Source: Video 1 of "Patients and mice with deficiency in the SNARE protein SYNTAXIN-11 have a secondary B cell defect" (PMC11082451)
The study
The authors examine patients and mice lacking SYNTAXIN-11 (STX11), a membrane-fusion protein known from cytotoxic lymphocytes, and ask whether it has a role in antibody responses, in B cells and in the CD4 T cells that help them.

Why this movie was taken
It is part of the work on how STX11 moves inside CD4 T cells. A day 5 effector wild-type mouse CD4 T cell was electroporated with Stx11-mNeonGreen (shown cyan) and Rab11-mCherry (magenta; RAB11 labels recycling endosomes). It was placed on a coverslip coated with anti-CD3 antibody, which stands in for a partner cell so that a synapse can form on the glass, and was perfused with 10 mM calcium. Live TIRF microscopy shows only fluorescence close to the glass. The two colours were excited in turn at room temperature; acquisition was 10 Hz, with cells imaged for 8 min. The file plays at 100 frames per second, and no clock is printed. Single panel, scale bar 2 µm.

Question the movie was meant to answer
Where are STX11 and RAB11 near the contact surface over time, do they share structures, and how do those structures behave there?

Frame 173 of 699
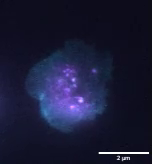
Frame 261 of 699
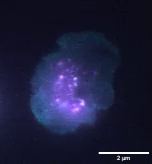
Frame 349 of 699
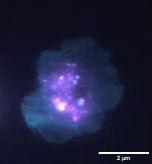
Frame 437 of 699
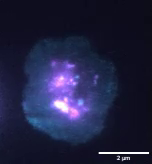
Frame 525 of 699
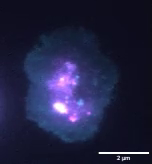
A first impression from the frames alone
RAB11-to-STX11 switches at three separated sites fall within about 12 frames. Frames show mixed endosomes at 300 that are STX11-rich by 320-323; the notes time the changes to 309, 313 and 321, with STX11 flares at 309 and 321. The other switches in the movie are scattered (61, 370, 497-501). The sites are roughly 0.6-1.2 µm apart by the printed bar, and the burst coincides with the rapid brightening of the large lower-left cluster. Inference: a cell-wide or contact-wide trigger, such as a calcium rise or clearing of cortical actin, may license several docked endosomes together. RAB11 loss with STX11 retained fits fusion, but RAB11 release without fusion, or mCherry loss unquenching nearby mNeonGreen, fits too. With so few events, chance clustering is possible.

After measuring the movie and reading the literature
Three endosomes lose RAB11 within 1.4 seconds
In one T cell, three separate endosomes at the contact surface lost the marker RAB11 but kept much of their STX11 within about 1.4 seconds, two of them with a brief STX11 spread that suggests fusion with the membrane; whether anything linked the three in time is untested.

What cannot be tested comes first. The idea of a shared trigger needs a calcium or actin signal and more RAB11-labelled cells; proof of fusion needs a luminal cargo. None is available: this is one cell in one movie, and the only other movie labels RAB7.

What is seen is firm. At 3 of 3 sites RAB11 falls within a few frames while STX11 wholly or partly stays. The left spot brightens in both colours at 309, then loses RAB11; the upper pair member loses about 45% of its RAB11 by 313 with steady STX11; the hooked compartment flares in STX11 at 321 and loses RAB11 by 323, keeping only part of its STX11. Using the 0.1 s spacing of the published panels, this spans about 1.4 s. The neighbouring pair member, the cell margin and the background do not step with them, and compression pulses fall on other frames.

Are they fusions? Around each site STX11 rises in a ring more than RAB11 does, a difference found at under 0.5% of 3,023 comparison spot-times. But the ring at the upper pair member lies mostly toward the left spot, so it may be that spot's spread. Rings of STX11 alone are not unusual in this window. The strong RAB11 loss at 370 has no clear ring, nor has 498. I therefore infer fusion for two sites, leave the third open, and make no claim for all six switches I accept in the movie.

Are they linked in time? Three of six switches share 14 frames, chance probability about 0.02; it is 0.06-0.13 for eight to ten events and 0.46 for all 17 loose detections. The window was picked after being seen, and the reverse search gives even larger groups. Most two-colour spots did not switch, contact area grew smoothly, and the lower-left cluster began brightening 25-30 frames earlier. Chance remains the default.

The paper already shows the third event as its fusion example, with RAB11 loss and STX11 retained. It does not describe the other two, though both end states are visible in Fig. 7K and 7M. RAB11 endosomes delivering STX11 clusters are known in killer T cells, where granule fusions can follow each other closely at high calcium. The spots measure 0.11-0.14 um by the printed bar, narrower than optics allow, so distances are uncertain.

What is left as new is modest: two undescribed events beside the published one, and a STX11 ring at two sites. The shared trigger is an untested guess.

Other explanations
Focus, laser or codec step: about 3%. Controls steady, switches staggered, keyframes elsewhere; end states visible in published panels.
RAB11 release without fusion: about 20% for A and C, 40% for B. B's core STX11 is steady and its halo is ambiguous; 370 looks like this too.
Unquenching of mNeonGreen as mCherry leaves: about 5% as sole cause. At A the STX11 flare coincides with RAB11's maximum (102 at 309), before the fall; B has no core gain.
Movement toward the glass: contributes at A, where both colours rise at 309, but cannot remove one colour.
Shared calcium rise or actin clearing: about 15-20%, untested. Three of about 11 two-colour spots switched; contact area grew smoothly (7,718 px at 301, 7,994 at 321, 8,200 at 341).
Local coupling from A to B (0.6 um by bar, 2-4 frames apart): about 10-15%. The STX11 step between them is suggestive only.
Percentages within one rival refer to that question, not to a single sum.

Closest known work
Nearest: PMC11082451 (source, opened): same movie, same kind of event and event C itself. Left as new: events A and B, the 1.4 s grouping in one cell, and the ring measurement at A and C.
PMC5241346 (review, opened in passages): reports RAB11 endosomes carrying STX11 to the killer-cell synapse and fusing first, leaving STX11 clusters (citing Halimani and Marshall, not opened); no grouping in time in the passages read.
PMC4546685 (opened in passages): killer-cell lytic granules, 5.02 +/- 3.09 fusions per secreting cell, called sporadic; at peak secretion capacitance steps were rarely under 500 ms apart. Fusions a second or so apart are thus ordinary at high calcium; other organelle, calcium forced.
PMC13679927 (opened in passages): STX11 and Orai1 calcium entry; no endosome bursts.
PMC4448150 (abstract only): actin depletion before granule secretion.

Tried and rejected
Loose detector: finds A, B, C, 370 and 498 but 17 in all, many in crowded clusters; the reverse search gives 70 with up to 7 in 14 frames, so it cannot set the event rate. Ratio-step score: 369, A, 499 and B are in its top five, but C is missed and reverse steps are as large. Montage: 361, 531, 607, 649 unconvincing; 341 a possible small second step in B; 193 no switch; 509 mostly fades. Ring test as proof for all switches: rejected, clear only at A and C. Bottom spot used as a ring control is not flat (green up to +4.8, red up to +9.3 at 5-6.5 px, before its own movement). Contact spreading as trigger marker: no jump. Video 2: inconclusive.

